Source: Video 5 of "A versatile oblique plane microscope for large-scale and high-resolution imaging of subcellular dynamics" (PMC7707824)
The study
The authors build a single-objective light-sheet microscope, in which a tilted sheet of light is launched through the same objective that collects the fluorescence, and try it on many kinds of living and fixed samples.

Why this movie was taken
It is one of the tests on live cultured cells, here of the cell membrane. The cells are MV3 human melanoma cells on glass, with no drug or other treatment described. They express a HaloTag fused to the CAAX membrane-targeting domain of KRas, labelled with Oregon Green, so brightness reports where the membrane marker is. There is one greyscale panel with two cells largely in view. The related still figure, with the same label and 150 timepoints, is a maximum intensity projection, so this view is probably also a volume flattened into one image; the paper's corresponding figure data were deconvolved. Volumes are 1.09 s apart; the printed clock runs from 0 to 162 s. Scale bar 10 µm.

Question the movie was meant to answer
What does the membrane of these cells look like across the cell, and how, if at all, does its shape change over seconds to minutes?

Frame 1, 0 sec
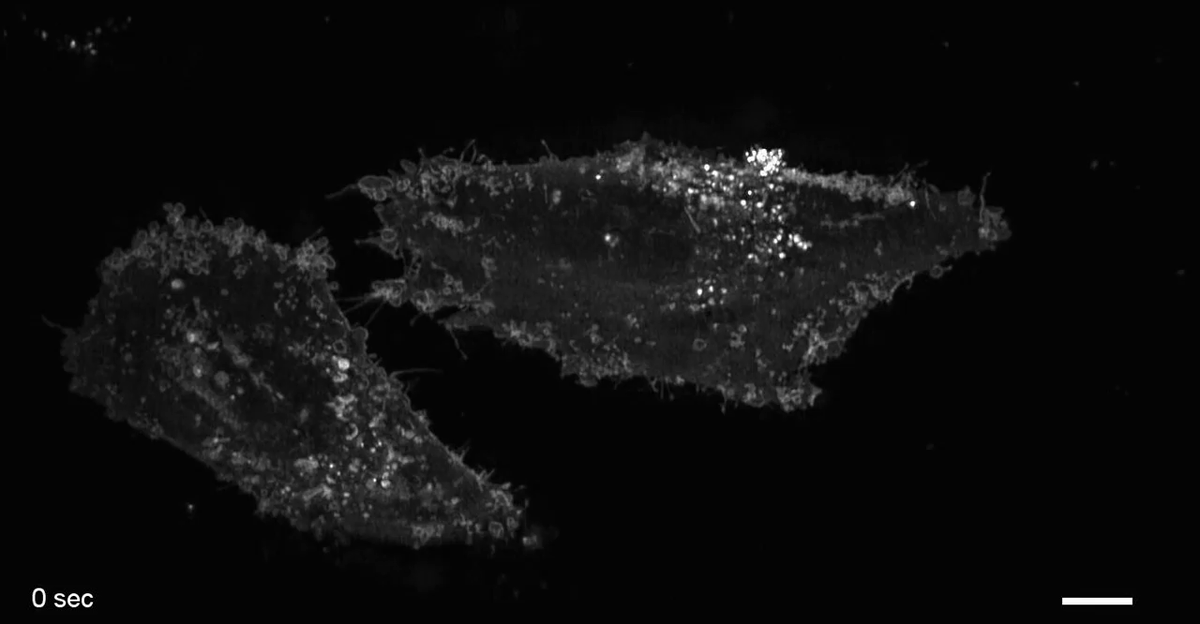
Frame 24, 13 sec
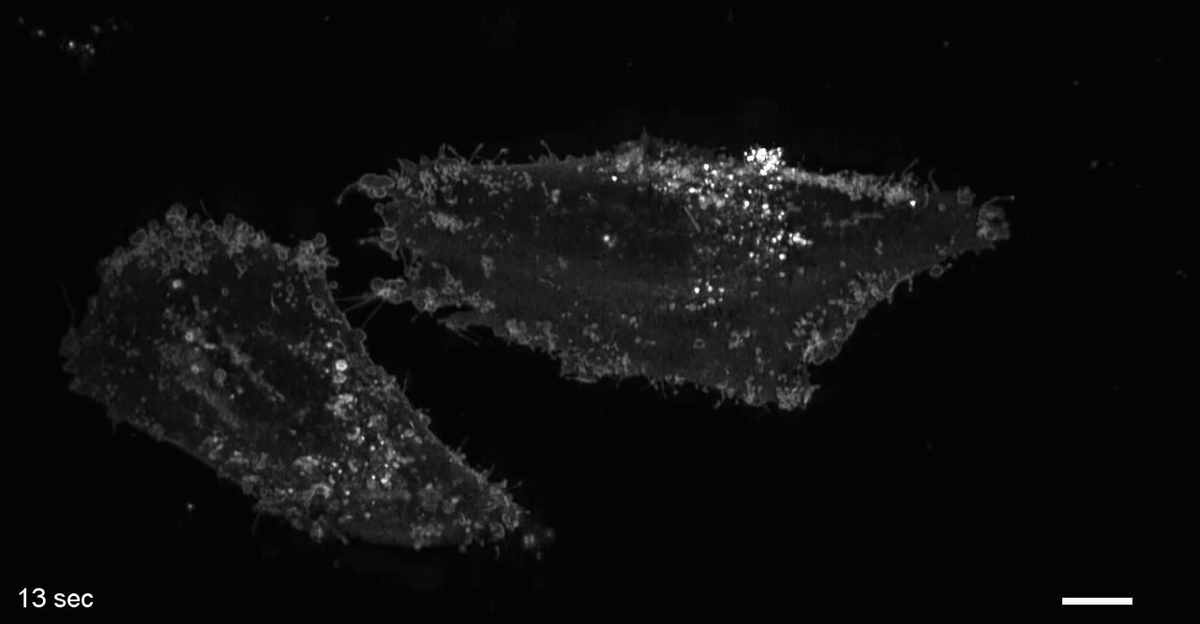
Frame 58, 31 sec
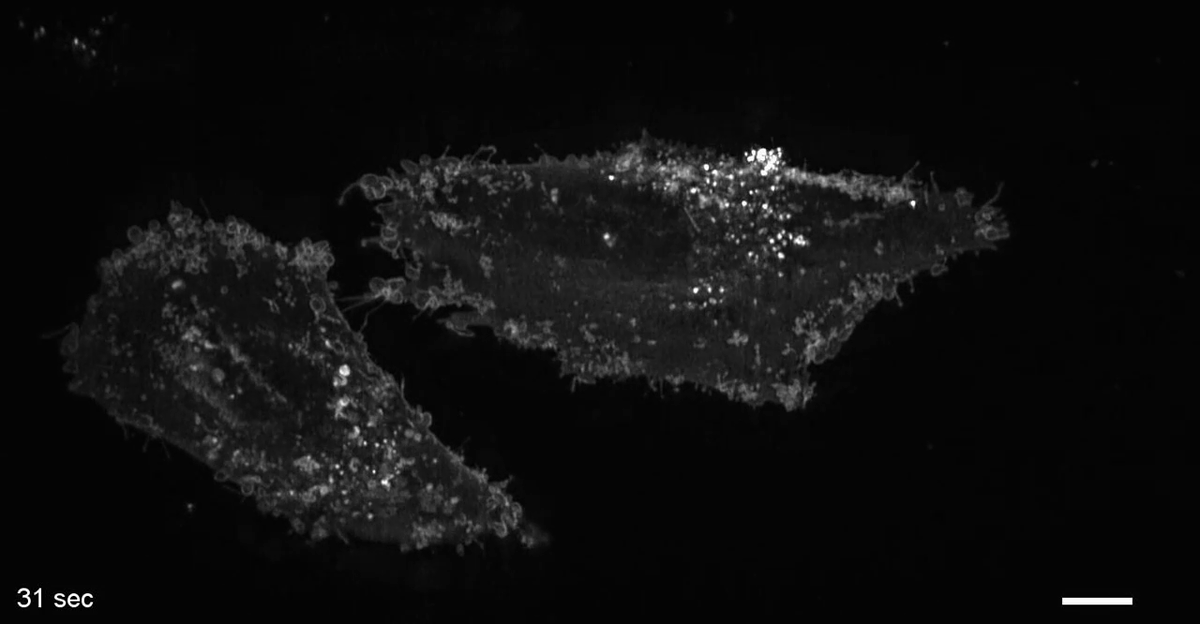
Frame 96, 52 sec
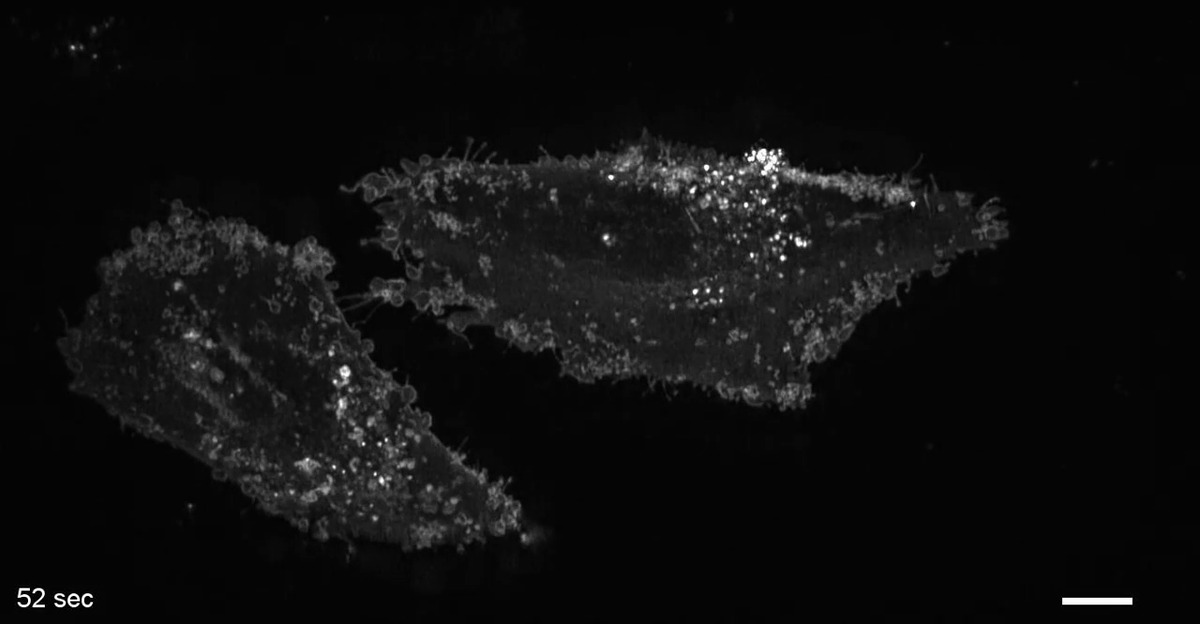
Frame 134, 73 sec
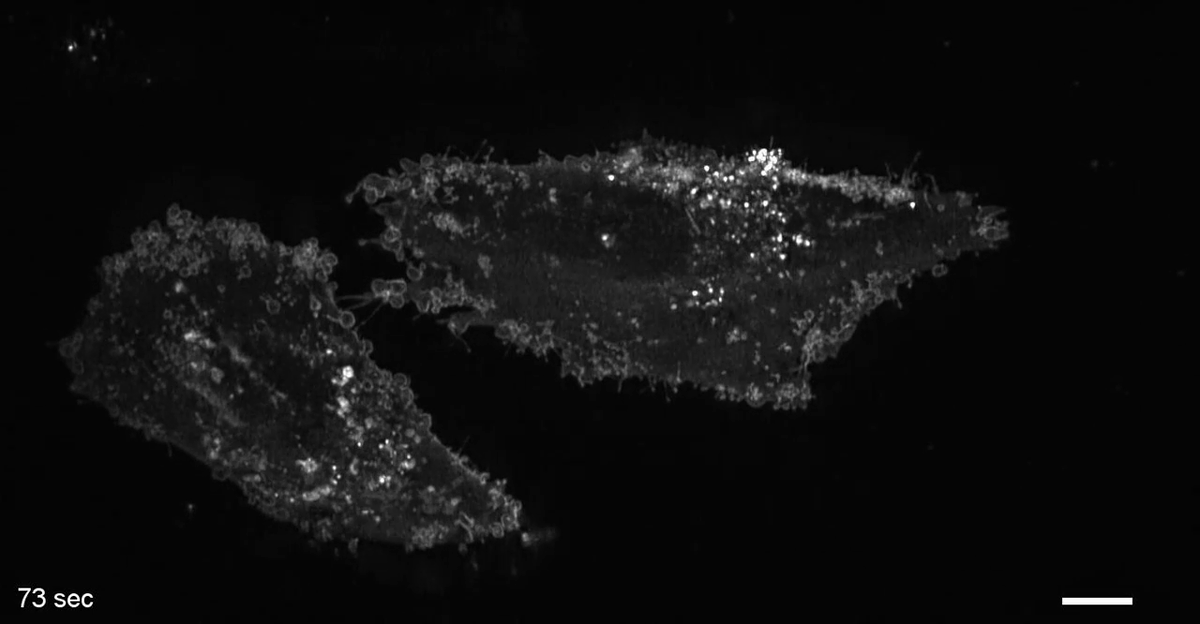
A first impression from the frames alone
A folded, contoured margin turns into a cluster of separate round rings. Early on this margin has a fairly continuous smooth outer outline with small folds behind it. By about 82 to 93 s several closed rings stand out, and by 125 to 162 s the margin is crowded with larger round rings. The notes mention only a single small ring here. This is a one-way change over minutes rather than balanced bleb cycling, so the population may be accumulating blebs because expansion outpaces repair. Gradual cortex weakening, swelling or photostress could cause this, as could membrane stored in folds being used to inflate blebs.

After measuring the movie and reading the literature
Small membrane rings increase at one cell edge
During less than three minutes of imaging, one stretch of a melanoma cell's edge went from a few broad folds to five or six small round membrane bubbles, with a similar but weaker rise along the edges of both cells in view; the cause was not tested.

What cannot be tested comes first: this movie has no actin label, light-dose control, recovery period or 3D data, so no cause can be established.

These melanoma cells carry a membrane marker, so a bleb, a bubble of membrane lifted off the actin cortex, appears in projection as a ring. The first reader saw a folded margin become a crowd of separate, larger rings and suspected accumulation.

On one stretch, the right arm of the corner, the change is real. Two or three broad lobes give way to distinct rings from about 82 s. My counts on shuffled crops rose from 0 to 5-6; a detector rose from 1.2 to 4.0-5.3. Added noise or background did not reproduce it, and drift was below one pixel.

Other parts fail. The isolated ring stays 1.2-1.3 µm, and median tracked size does not grow. The left side was crowded from the start. Nor is the change one-way: outside the corner, deaths nearly match births from volume 60 on, and only 7 of 38 early-born and 20 of 56 mid-movie rings were tracked to the end. Broken tracks inflate those losses, but simple accumulation is not shown.

The rise is not special to the corner. Edge counts rose in 2 of 2 cells and not over their interiors at one detector score. At stricter scores those edge trends vanish or reverse, so this wider claim is weak, though a hand-counted stretch on the other cell also rose from 0 to 3-4.

Late on, 2 of 2 remaining thin bridges between the cells look beaded. One was measured cleanly, its intensity variation going from at most 0.10 to 0.16-0.26. Smooth shafts elsewhere stay smooth, so this is not general, and deconvolution of a bleaching signal could exaggerate it.

Weaker cortex support, perhaps helped by light, is my leading inference at about 40%: two cells drift together and off-cell specks dimmed. Ordinary blebbing with a passing imbalance is nearly as likely. Osmotic drift is open, since small osmolarity drops can start such protrusions, although area grew only 1.2%. One bright edge became a ring within about 15 s, which fits folds feeding blebs but cannot prove it.

The authors already call these cortical blebs and show a filopodium growing one. What remains is a time trend they do not report: a modest case of a familiar behaviour. Comparing sparse with continuous illumination would test the light explanation.

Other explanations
1. Ordinary blebbing with a passing imbalance of births over deaths, ~35%. For: births and deaths are close outside the corner, the tracked number falls again after volume 100 (partly censoring), and the authors report blebs as normal here. Against: 2 of 2 cells rise together at score 0.16, and bridges bead late.
2. Osmotic or thermal drift or swelling, ~15%. For: small osmolarity drops start bleb-like protrusions at once. Against: projected area rises only 1.2% (205,088 to 207,546 px). Height not measurable here.
3. Imaging or processing change, ~10%. For: the movie is deconvolved, high-frequency noise rises 4.61 to 5.86 and background 4 to 6, the trend vanishes at strict scores, and the fainter off-cell speck broadens (sigma 1.83 to 2.62) as it dims. Against: drift under 1 px, brighter speck keeps its width (2.30 to 2.36), added noise or offset does not reproduce the rise, and a ring birth is directly visible. Bridge beading is the part most exposed to this rival.
4. Folds as the membrane source: compatible with 1 of 1 ring birth followed closely. A projection cannot separate unfolding from a bleb passing over a fold. Untested.

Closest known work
Nearest opened: PMC7707824 (source; passages and figures). Same cells, blebs named, one tip bleb shown; what is left is only the time trend on one margin, its weaker echo on both cells, and late beading of two bridges. PMC3616121 (opened, passages): imposed osmolarity drops start bleb-like protrusions in AQP9 cells; different cells, known trigger. PMC9538341 (opened, passages): review of light and oxidants changing actin; no such bleb build-up in passages read. PMC4632591 (opened, but the text search matched nothing; abstract read): retraction thought to need cortex reassembly. Abstracts only: PMC7018976 (model of beaded nanotubes), PMC8371123 (membrane reservoirs), PMC11503488 (rhodamine phototoxicity).

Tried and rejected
Drift and sharpness, added noise and offset: do not explain the rise, though one faint speck broadened. Loss of movement: not found. Stricter scores 0.20 and 0.25: edge trends vanish or reverse. Pure accumulation: not supported; most tracked rings end before the movie does. Field-wide filopodial beading: dropped, because smooth shafts persist. First tracking script returned nothing and was redone. Bulb-tipped filopodia look commoner late but were not counted.

